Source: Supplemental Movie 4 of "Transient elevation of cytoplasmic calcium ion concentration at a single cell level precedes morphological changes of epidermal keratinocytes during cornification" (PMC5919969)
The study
The authors use two-photon microscopy in living, isoflurane-anaesthetised adult mice (8-24 weeks old) to follow cytoplasmic calcium in epidermal keratinocytes in different layers of the epidermis and at different skin sites, without deliberate stimulation.

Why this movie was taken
It is part of the description of the basal layer, the lowest layer of the epidermis, in the steady state. Here the site is hind paw skin, which lacks hair follicles; the same layer was also filmed in ear skin. The mice express the calcium sensor GCaMP3 systemically (green, brighter when calcium rises). Blue is second-harmonic signal from dermal collagen; in comparable images of the paper red is autofluorescence. Single panel, horizontal view. The printed clock (h:m:s) runs from 00:00:00 to 00:10:00; the exact frame interval is not given, and some of the file's frames are duplicates. Scale bar 40 µm.

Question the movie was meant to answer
Does calcium in the basal layer of unstimulated hind paw skin change over minutes and, if so, where, how often and for how long, and is this similar to or different from ear skin?

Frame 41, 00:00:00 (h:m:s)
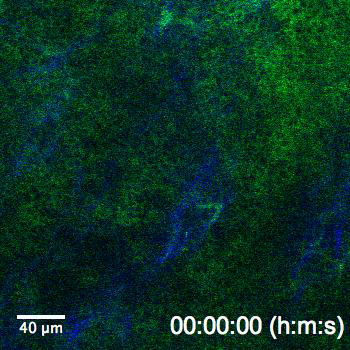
The basal keratinocytes, the proliferative layer that renews the epidermis, are mostly at low resting calcium: GCaMP3 signal is faint and grainy across the sheet, and no single cell stands out as clearly bright. These cells sit on the basement membrane, and second-harmonic signal from collagen in elongated patches and strands among them shows that the optical plane grazes an uneven epidermal–dermal border. One collagen-rimmed profile, tens of micrometres long, is probably a dermal ridge or papilla cut across. The brighter signal along its edge need not be keratinocyte calcium, because the sensor is expressed systemically and dermal cells or autofluorescence could contribute.

A resting keratinocyte keeps cytosolic calcium low by pumping it out of the cell and into the endoplasmic reticulum. In other work, store release through IP3 receptors, followed by entry through the plasma membrane, raises it transiently, and ATP or gap junctions can pass the rise to neighbours. The movie asks whether such rises occur without stimulation in hairless paw skin.

A broad region of the sheet has higher GCaMP3 signal. With one frame, I cannot tell raised calcium from more sensor-bearing cytoplasm in a tilted plane; a calcium rise should change over time and follow cell outlines.

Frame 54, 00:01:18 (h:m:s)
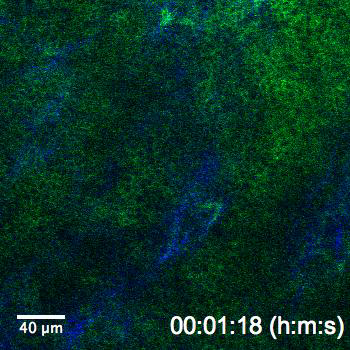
The basal keratinocytes stay at resting calcium through these 78 seconds: no cell brightens and dims against its neighbours, and no wave crosses the sheet. Leak into the cytosol and pumping out of it are therefore probably in balance in most cells, with no release large enough to lift GCaMP3 above the grain. A small or very brief rise in one cell could still be hidden in that noise.

The broad region of higher GCaMP3 signal keeps its place and extent. This favours a standing difference, such as more sensor-bearing cytoplasm where the plane cuts slightly higher in the epidermis, over a transient, although a sustained higher baseline is not excluded.

The bright edge of the collagen-rimmed profile also persists, with only flicker. That steadiness fits autofluorescence or a sensor-bearing dermal cell better than a keratinocyte calcium spike. The collagen pattern barely shifts, so tissue movement is unlikely to be masking a large calcium event.

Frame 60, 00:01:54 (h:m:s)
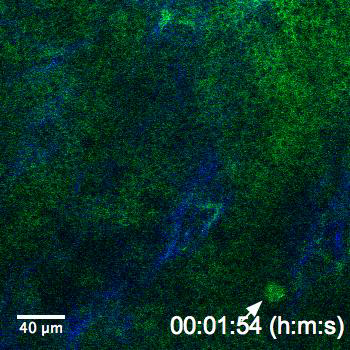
One basal keratinocyte, or possibly two touching ones, has raised its cytosolic calcium abruptly and alone. At 00:01:48 this place could not be told from its resting neighbours; by 00:01:54 GCaMP3 is about 2.6 times its resting level across a compact profile some 14 µm wide beside a collagen strand, marked by the authors' arrow. That footprint, about 160 µm², is nearly twice the 90 µm² or so that each cell of this sheet occupies on average, so it is a large cell or a pair; I treat it as one. A rise within about 6 s, with no visible build-up, suggests rapid channel-mediated release or entry, probably IP3-driven store release, rather than slow drift in pumping; the movie cannot identify the source or the trigger.

The surrounding cells stay dim, so calcium has not visibly passed to them through gap junctions or ATP. Signal fills the profile, so the rise has already spread through the cytoplasm in this plane. Collagen and the persistent bright structures hold their places, which argues against a focus shift. A sensor-bearing immune cell is possible, but sudden appearance without visible travel favours a resident cell. The duration is still unknown.

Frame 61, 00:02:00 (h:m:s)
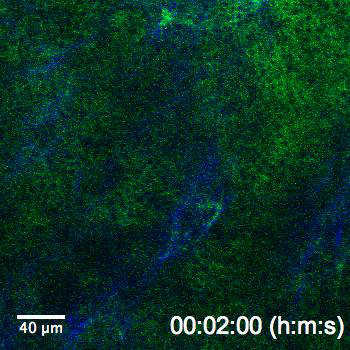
The basal keratinocyte has already cleared its calcium rise: GCaMP3 filled the cell at 00:01:54, but by 00:02:00 its profile has merged back into the dim sheet. Since it was also at rest at 00:01:48, the detectable rise lasted less than about 12 s. GCaMP3 decays within about a second in other work, so the loss of signal probably follows calcium itself. The release or entry channels must have closed, and pumps have probably returned calcium to the endoplasmic reticulum and out of the cell. There is no lasting plateau that would suggest prolonged entry.

No neighbour brightens as this cell dims, so the rise stayed within one cell at this time resolution. Nearby collagen and the persistent bright structures remain, making a focus change unlikely. A crawling immune cell would hardly leave in 6 s, which further favours a resident cell. Sampled this sparsely, equally brief rises elsewhere could be missed.

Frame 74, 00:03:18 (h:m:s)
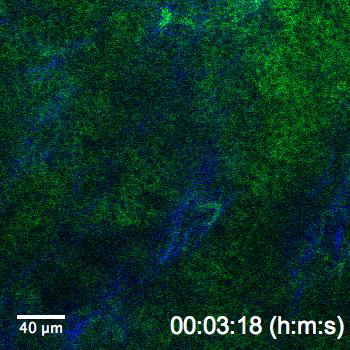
A second cell raises its calcium near 00:03:00, beside the far end of the arc next to the persistent bright structure, and the authors' arrow marks it. GCaMP3 in a patch about 9 µm across is already some 16% up at 00:02:54, peaks near 56% at 00:03:00, is still about 22% up at 00:03:06 and is back at rest by 00:03:12. This rise therefore lasted between about 12 and 24 s, with a visible foot and tail, unlike the abrupt event near 00:01:54. Release or entry probably ran slightly longer here before pumping overtook it. The peak is smaller, so the release may be weaker or the cell only partly in the optical plane. The collagen signal at the same place does not change, so movement is an unlikely cause. The cell lies at the border of the collagen, so a sensor-bearing dermal cell remains possible.

No neighbour follows it. The cell that fired near 00:01:54, on the other side of the sheet, shows no second rise, so neither place gives a sign of rapid oscillation or of spread through ATP or gap junctions. The broad region of higher GCaMP3 signal and the bright edge of the collagen-rimmed profile persist.

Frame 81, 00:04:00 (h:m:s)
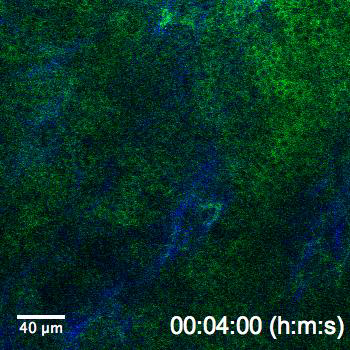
The basal keratinocytes are mostly at resting calcium for another 42 seconds, with one weak exception. At the field's edge, just beyond the broad region of higher GCaMP3 signal, a small patch brightens by roughly 25-35% from 00:03:36 to 00:03:48, peaks at 00:03:42 and is gone by about 00:03:54. The authors do not mark it and only part of it is in view, but three successive views and steady collagen signal make a small calcium rise, held for some 12-24 s, more likely than grain. No neighbour follows. The cells that fired near 00:01:54 and 00:03:00 show no repeat, so their rises look like occasional events rather than cycles of a fast oscillation.

In the broad region, small dark, rounded spots sit within a brighter mesh. These are probably nuclei, which largely exclude GCaMP3, each surrounded by cytoplasm; they are spaced about 7-8 µm apart, as in a closely packed keratinocyte layer. The mesh has been equally strong since 00:00:00, which supports a standing difference in sensor-bearing cytoplasm rather than a calcium change. The edge of the collagen-rimmed profile also holds steady.

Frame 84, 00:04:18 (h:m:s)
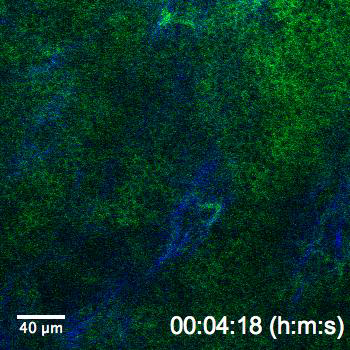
The basal keratinocytes stay at resting calcium for another 18 seconds. At views 6 s apart no cell lights up and recovers; the place that fired near 00:01:54 shows at most a grain-level flicker in part of its outline at 00:04:12, and the cell marked at 00:03:00 stays at rest. Only a pulse shorter than about 6 s could have gone unseen, so most cells are probably holding release and pumping in balance.

The tissue is also still. The collagen keeps its pattern from view to view to within the grain, and the arc beside the persistent bright structure stays within a few per cent of its usual level. Breathing therefore hardly moves this plane, and the sheet's quietness is not an artefact of cells slipping out of it.

That stability strengthens the reading of the events near 00:01:54 and 00:03:00 as true calcium rises: each changed sensor signal in one place while the collagen beside it did not change.

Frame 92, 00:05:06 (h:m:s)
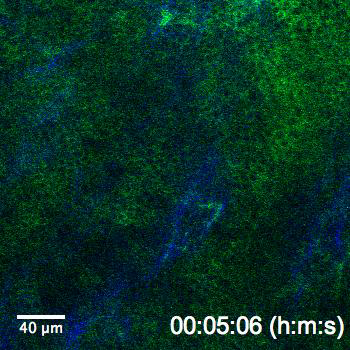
The basal keratinocytes stay at resting calcium for another 48 seconds: no whole cell brightens and recovers in views 6 s apart, and neither the cell that fired near 00:01:54 nor the one marked at 00:03:00 has repeated. The field is nearly 300 µm across and holds roughly 800 cells, judging by their dark nuclei, yet in five minutes only two marked rises and one faint candidate at the field's edge have been detected. Large releases are therefore rare per cell, although pulses shorter than the gap between views may have been missed.

The persistent bright structure, its thin arc and the hooked edge of the collagen-rimmed profile all stay within their usual flicker through this interval, and the collagen pattern does not move. Signal that neither pulses nor drifts while keratinocytes do pulse nearby fits sensor-bearing dermal cells at steady calcium, or autofluorescent material, better than repeated keratinocyte spikes. The movie does not say which of these it is.

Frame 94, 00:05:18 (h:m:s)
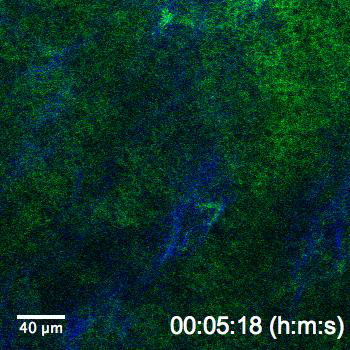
The basal keratinocytes stay at resting calcium for another 12 seconds. In views 6 s apart no whole cell brightens and recovers, and the cells that fired near 00:01:54 and 00:03:00 remain silent, so release and pumping are probably still balanced across the sheet.

The bright edge of the collagen-rimmed profile keeps its hooked shape in all three views and its level varies by only a few per cent. The arc beside the persistent bright structure is equally steady, and the collagen around both keeps its place. A signal that holds its form and level this long fits a sensor-bearing dermal cell at rest or autofluorescent material along the ridge better than repeated keratinocyte spikes.

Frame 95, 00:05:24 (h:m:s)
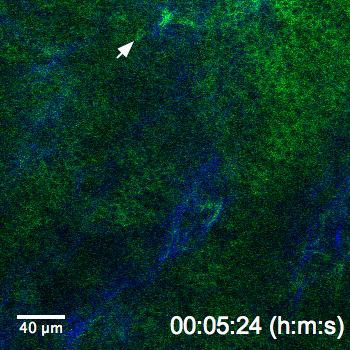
A basal keratinocyte near the persistent bright structure shows a small calcium rise. The authors' arrow appears at 00:05:24, and just beyond its tip GCaMP3 is about 20% above rest in a cell that was at its usual level at 00:05:18. The cell, roughly 10 µm long, carries a slightly brighter cytoplasmic ring around a dark nucleus than its neighbours even at rest. The rise is several times weaker than the one near 00:01:54 and only modestly above the grain, so without the arrow I would hesitate to call it. It could be the first seconds of channel-mediated release, a small release, or a cell only partly in the optical plane. It is not a repeat: this cell lies well over 200 µm from the one that fired near 00:01:54 and about 50 µm from the one marked at 00:03:00.

The collagen and the arc beside the bright structure do not change over the same 6 s, so a depth shift is an unlikely cause. No neighbour brightens with it.

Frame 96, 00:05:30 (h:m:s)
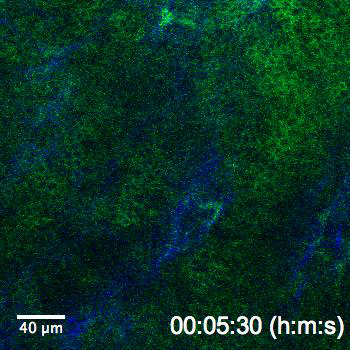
The marked basal keratinocyte is already coming down without reaching a large calcium rise. The authors' arrow is gone by 00:05:30 and GCaMP3 in the cell has slipped from about 20% to about 10-14% above rest, close to the grain. My suggestion that 00:05:24 might catch the first seconds of a larger release is therefore not supported; a small release that pumping is already reversing fits better. No neighbouring cell brightens, so nothing suggests calcium spreading from it.

Elsewhere, thin signal along the collagen strands on the side of the sheet where the first cell fired strengthens by about 40% at 00:05:30 over a few micrometres. It follows a slender, process-like outline and the collagen signal there does not change, so it is probably a brief calcium rise in part of a sensor-bearing dermal or dendritic cell, or a nerve fibre, rather than in a keratinocyte. The authors do not mark it.

The other basal cells stay at rest.

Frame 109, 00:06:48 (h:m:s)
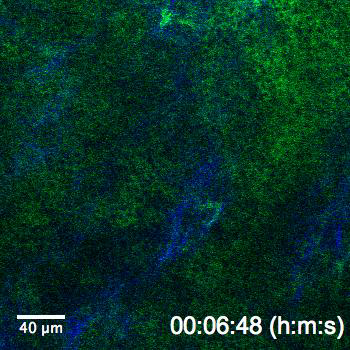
The basal keratinocytes stay at resting calcium for most of these 78 seconds: in views 6 s apart no whole cell lights up and recovers, and no wave crosses the sheet. The cell marked at 00:05:24 is back at its usual level by 00:05:36 and stays there, so its small rise lasted less than about 18 s and ended in seconds, as expected if pumps cleared a small release.

A small patch just beyond the end of the arc beside the persistent bright structure is about 30% brighter at 00:05:36 and nearly back at rest by 00:05:42. It is diffuse, unmarked and does not outline a cell, so I would keep it only as a weak candidate. The silence otherwise rules out a sustained plateau or slow spreading wave bright enough to rise above the grain, though not pulses shorter than 6 s.

The broad region of higher GCaMP3 signal keeps its position and its mesh of dark, probably nuclear, spots, with only grain-level flicker, and the collagen is steady. After more than six minutes this fits a standing difference in sensor-bearing cytoplasm better than calcium signalling.

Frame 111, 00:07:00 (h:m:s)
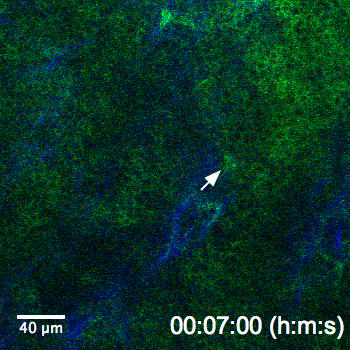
A basal keratinocyte just beyond the upper end of the collagen-rimmed profile has raised its calcium modestly. GCaMP3 is about 40% above rest at 00:07:00 in a compact patch about 10 µm across, at the tip of the authors' arrow; at 00:06:54 it was still at its resting level, so the rise took 6 s or less. That speed fits a brief opening of release or entry channels, but the source cannot be identified. The rise is weaker than the one near 00:01:54, so the release may be small, already decaying, or only partly in the optical plane.

At the same moment a thin streak, about 12 µm long and only 2-3 µm wide, brightens by a similar fraction some 60 µm away toward the persistent bright structure. Its shape suggests a slender process, perhaps of a dendritic cell or nerve, rather than a keratinocyte body. Nothing brightens between the two, so there is no sign of a wave joining them, and the coincidence may be chance. The collagen holds its pattern, so a depth shift is an unlikely cause of either. Cells beside the marked one stay dim.

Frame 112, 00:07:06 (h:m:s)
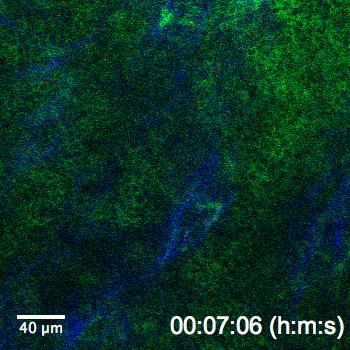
The marked basal keratinocyte is letting its calcium rise subside: GCaMP3 in the patch beyond the collagen-rimmed profile falls from about 40% to about 15% above rest by 00:07:06, and the authors' arrow is gone. Its peak therefore lasted less than about 12 s, as in the event near 00:01:54, though here a small tail remains where the first cell had cleared completely. Channels have probably closed while pumps are still bringing calcium down, with no bright plateau.

The collagen and the hooked bright edge of the profile stay within their usual flicker over the same 6 s, so the dimming reflects the cell rather than a change of plane. That makes this a real event, weaker than the first. The thin streak that brightened with it has also dropped, to about 17% above its usual level.

No neighbour brightens as the patch fades, so again there is no sign of spread, and the broad region of higher signal shows only grain-level flicker.

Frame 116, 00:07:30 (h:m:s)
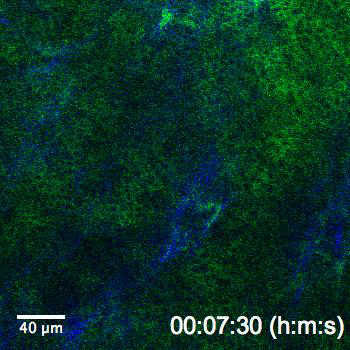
The basal keratinocytes return to, or stay at, resting calcium for these 24 seconds: in views 6 s apart no whole cell brightens and recovers, and no wave crosses the sheet. The cell that fired near 00:07:00 is only some 7% above rest at 00:07:12 and at its resting level from 00:07:18. Its pumps have therefore finished clearing the small tail within about 20 s of the peak, with no sustained entry and no quick second release. As with the earlier cells, this looks like a single pulse rather than one cycle of a fast oscillation, although 24 s is a short watch.

The thin streak that brightened with it holds about 20% above its usual level at 00:07:12, then fades by 00:07:18. That slightly longer course, in something too slender for a keratinocyte body, again suggests a separate process-bearing cell or nerve fibre.

Neighbouring cells show no delayed response, so slow spread through ATP has no support. The collagen-rimmed profile and its hooked bright edge stay put.

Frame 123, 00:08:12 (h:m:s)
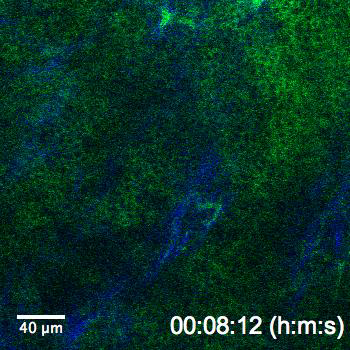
A cell cut by the field's edge, beside the broad region of higher GCaMP3 signal, has probably raised its calcium. Its visible part is near its usual level at 00:07:54, about 30% brighter at 00:08:00, when the authors' arrow marks it, about 35% at 00:08:06 and still near 30% at 00:08:12. The rise took 6 s or less but has already lasted at least 12 s near its peak, longer than the event near 00:01:54, so release or entry must continue, or recur, against pumping.

The evidence is weaker than for that first event. The spot is bright even at rest, only part of the cell is visible, and collagen lies alongside, so a sensor-bearing dermal cell is possible. The persistent bright structure and its arc are also slightly brighter at 00:08:12, but the patch had already reached its full height at 00:08:06 when the arc was at its usual level, so a depth shift does not explain it well.

No neighbour visibly follows, although spread beyond the field would be missed. Elsewhere the basal keratinocytes stay at rest, and none of the earlier cells repeats.

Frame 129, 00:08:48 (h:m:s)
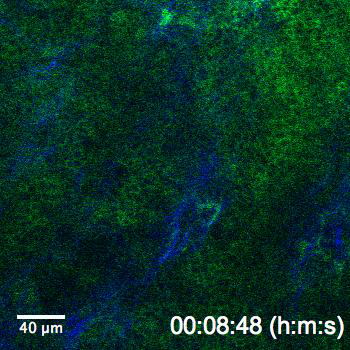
Thin, branching signal along the collagen strands about 45 µm from the place that fired near 00:01:54 brightens sharply at 00:08:48. GCaMP3 there is about 18% up at 00:08:42 and 60% up at 00:08:48, while the collagen signal beside it does not change. That is a stronger relative rise than in most of the cells the authors marked, and movement does not explain it. Its forked, slender outline fits a process-bearing cell, perhaps a dermal or dendritic cell or a nerve, rather than a keratinocyte body; the systemic sensor cannot tell these apart, and the authors do not mark it.

The cell cut by the field's edge, meanwhile, comes down from its probable calcium rise: it is still about 24% up at 00:08:18, 10% at 00:08:24 and near its usual level from 00:08:30. Its elevation therefore lasted roughly 20-30 s, clearly longer than the event near 00:01:54, before pumping overtook release or entry.

The remaining basal keratinocytes stay at rest. In views 6 s apart none shows a whole-cell rise and recovery, and the earlier cells do not repeat, so large releases still look sparse and uncoordinated.

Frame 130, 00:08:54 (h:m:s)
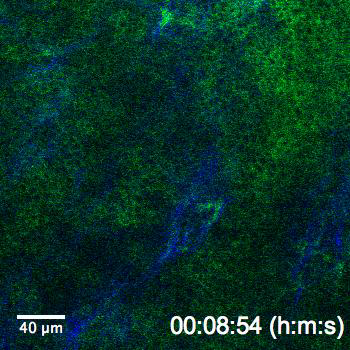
The forked, process-like signal along the collagen strands is still raised 6 s after its peak: GCaMP3 there is about 43% above rest at 00:08:54, down from 60%. Its calcium is falling more slowly than in the keratinocyte that fired near 00:01:54, which cleared within one 6-s step. A longer-lasting entry, slower pumping or a different cell type could each explain that. The collagen beside it is steady, so the fading follows the sensor, not the plane.

The basal keratinocytes stay at resting calcium for these 6 seconds: no whole cell brightens against its neighbours, none of the marked cells rises again, and the cell at the field's edge shows no renewed release. The hooked edge of the dermal ridge is slightly brighter, by under 10%, which is little more than its usual flicker; it keeps its form, and the collagen of the ridge does not change with it. A small calcium rise in a sensor-bearing dermal cell along that edge is not excluded.

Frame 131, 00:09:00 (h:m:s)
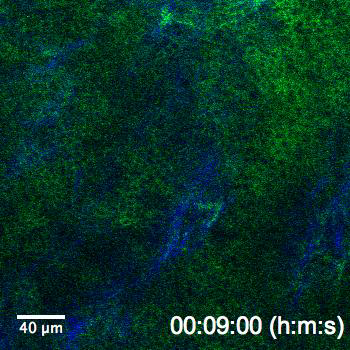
The process-like signal along the collagen strands has nearly returned to rest by 00:09:00: GCaMP3 there is only about 12% above its usual level, after 60% at 00:08:48 and 43% at 00:08:54. The whole rise, from its foot at 00:08:42, thus ran for roughly 20 s before pumps brought calcium down. A rise and fall in one slender outline, with collagen unchanged, supports a true transient in a process-bearing cell over tissue movement. No keratinocyte beside it brightens, so it has not visibly triggered the epidermis above.

The basal keratinocytes remain at resting calcium for another 6 seconds, and none of the earlier cells fires again. Release and pumping are probably still balanced across the sheet, although a pulse shorter than this gap could be missed. The hooked edge of the dermal ridge is back at its usual level, so its slight strengthening at 00:08:54 was probably flicker. The broad higher-signal region and the persistent bright structure keep their places.

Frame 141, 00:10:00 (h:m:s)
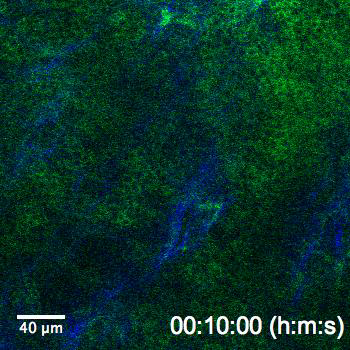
The basal keratinocytes finish the ten minutes mostly at resting calcium, with one small late rise. Beside the collagen patches on the side of the sheet opposite the broad higher-signal region, a patch about 8 µm across is at rest at 00:09:36, 40% brighter at 00:09:42, nearly 50% at 00:09:48 and only some 10% up at 00:09:54. It lies within the cell mosaic rather than on collagen, so a keratinocyte rise of roughly 6-18 s is plausible, although the authors do not mark it. No neighbour follows, no wave crosses the sheet and none of the earlier cells fires again.

Across the movie the authors mark five rises at five different places. The one near 00:01:54 is by far the strongest; those at 00:03:00 and 00:07:00 are clear but smaller, the one at 00:05:24 is barely above the grain, and the edge cell's at 00:08:00 lasts longest. A few unmarked patches and a forked, process-like structure also rise and fall. None spreads visibly. The tissue hardly moves, so these are unlikely to be shifts of plane. Most cells probably keep release and pumping balanced, interrupted by occasional cell-autonomous pulses.

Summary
Basal keratinocytes, which renew the epidermis from the basement membrane, hold cytosolic calcium low by balancing leak against pumping. Over ten minutes most of this sheet stayed at rest, with GCaMP3 barely above the grain. Five places, all different, are marked by the authors as leaving that balance. The first, one large cell or a touching pair, was at rest at 00:01:48, about 2.6 times brighter at 00:01:54 and at rest again by 00:02:00. A second, near the bright structure, rose from 00:02:54, peaked about 56% up at 00:03:00 and cleared by 00:03:12. A third reached only about 20% at 00:05:24; a fourth about 40% at 00:07:00, fading by 00:07:06; and an edge-cut cell stayed about 30% up from 00:08:00 to 00:08:12 and was near rest by 00:08:30. Such speed suggests channels opening and closing, probably IP3-driven store release, followed by pumping; the movie identifies neither source nor trigger. Unmarked rises included a forked, process-like structure at 00:08:48 (60%) and a small patch at 00:09:42–00:09:48. No neighbour visibly followed and no wave crossed the sheet. The broad region of higher signal and the bright structures by collagen persisted throughout, fitting standing differences in sensor or tissue content. The collagen pattern held still from view to view, its signal only brightening by some 7–10% over the ten minutes, so movement does not explain these brief rises.

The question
Yes, calcium changes without deliberate stimulation, at scattered single places, briefly. Among roughly 800 cells the authors mark five events in ten minutes, with no detected repeat. At 6 s per view, the first lasted under about 12 s, the second about 12–24 s and the edge cell roughly 20–30 s. This is a minimum, because pulses shorter than 6 s could fall between views. A companion basal-layer film from hair-bearing skin, presumably ear, shows isolated rises of similar length (median about 6 s, most under 24 s) but far more of them: with one detection rule and equal 6-s sampling, about 30–45 times more per area. So the spikes look alike in form and duration but sparser here. That is one film each, and depth, brightness and choice of field could contribute. The companion films also show clusters and a spreading event, which this paw field does not.

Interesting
1. The pulses differ in duration. The strongest ended within about 12 s, whereas the edge cell stayed high for at least 18 s, which could mean store release alone versus added entry. Confidence is moderate that the durations differ, low on the cause. Faster volumetric imaging with a calcium-insensitive reference dye, then blocking store-operated entry, would test it.

2. The rises stayed local, although keratinocytes can share calcium through gap junctions. In ear basal layer, about two thirds of events were isolated single-cell spikes and about a third were clusters of neighbours; G2 cells were needed for normal activity, and connexin 43 coordinated it at large scale but not within local neighbourhoods (PMC10140546). Five local events are therefore not strong evidence of weak coupling in paw skin; a cell-cycle reporter in this site would show whether fewer G2 cells explain the sparse firing.

3. The process-like structure along the collagen rose and fell at 00:08:48–00:09:00 while the collagen did not change. It may be a dermal or dendritic cell or a nerve, and a brief rise at 00:05:30 nearby may be part of the same network. I am fairly sure the rise is real, but unsure of the cell type. Keratinocyte-restricted GCaMP and nerve or dendritic-cell labels would distinguish these. The hooked ridge edge and the bright structure, by contrast, never pulsed, which fits resting dermal cells or autofluorescence.

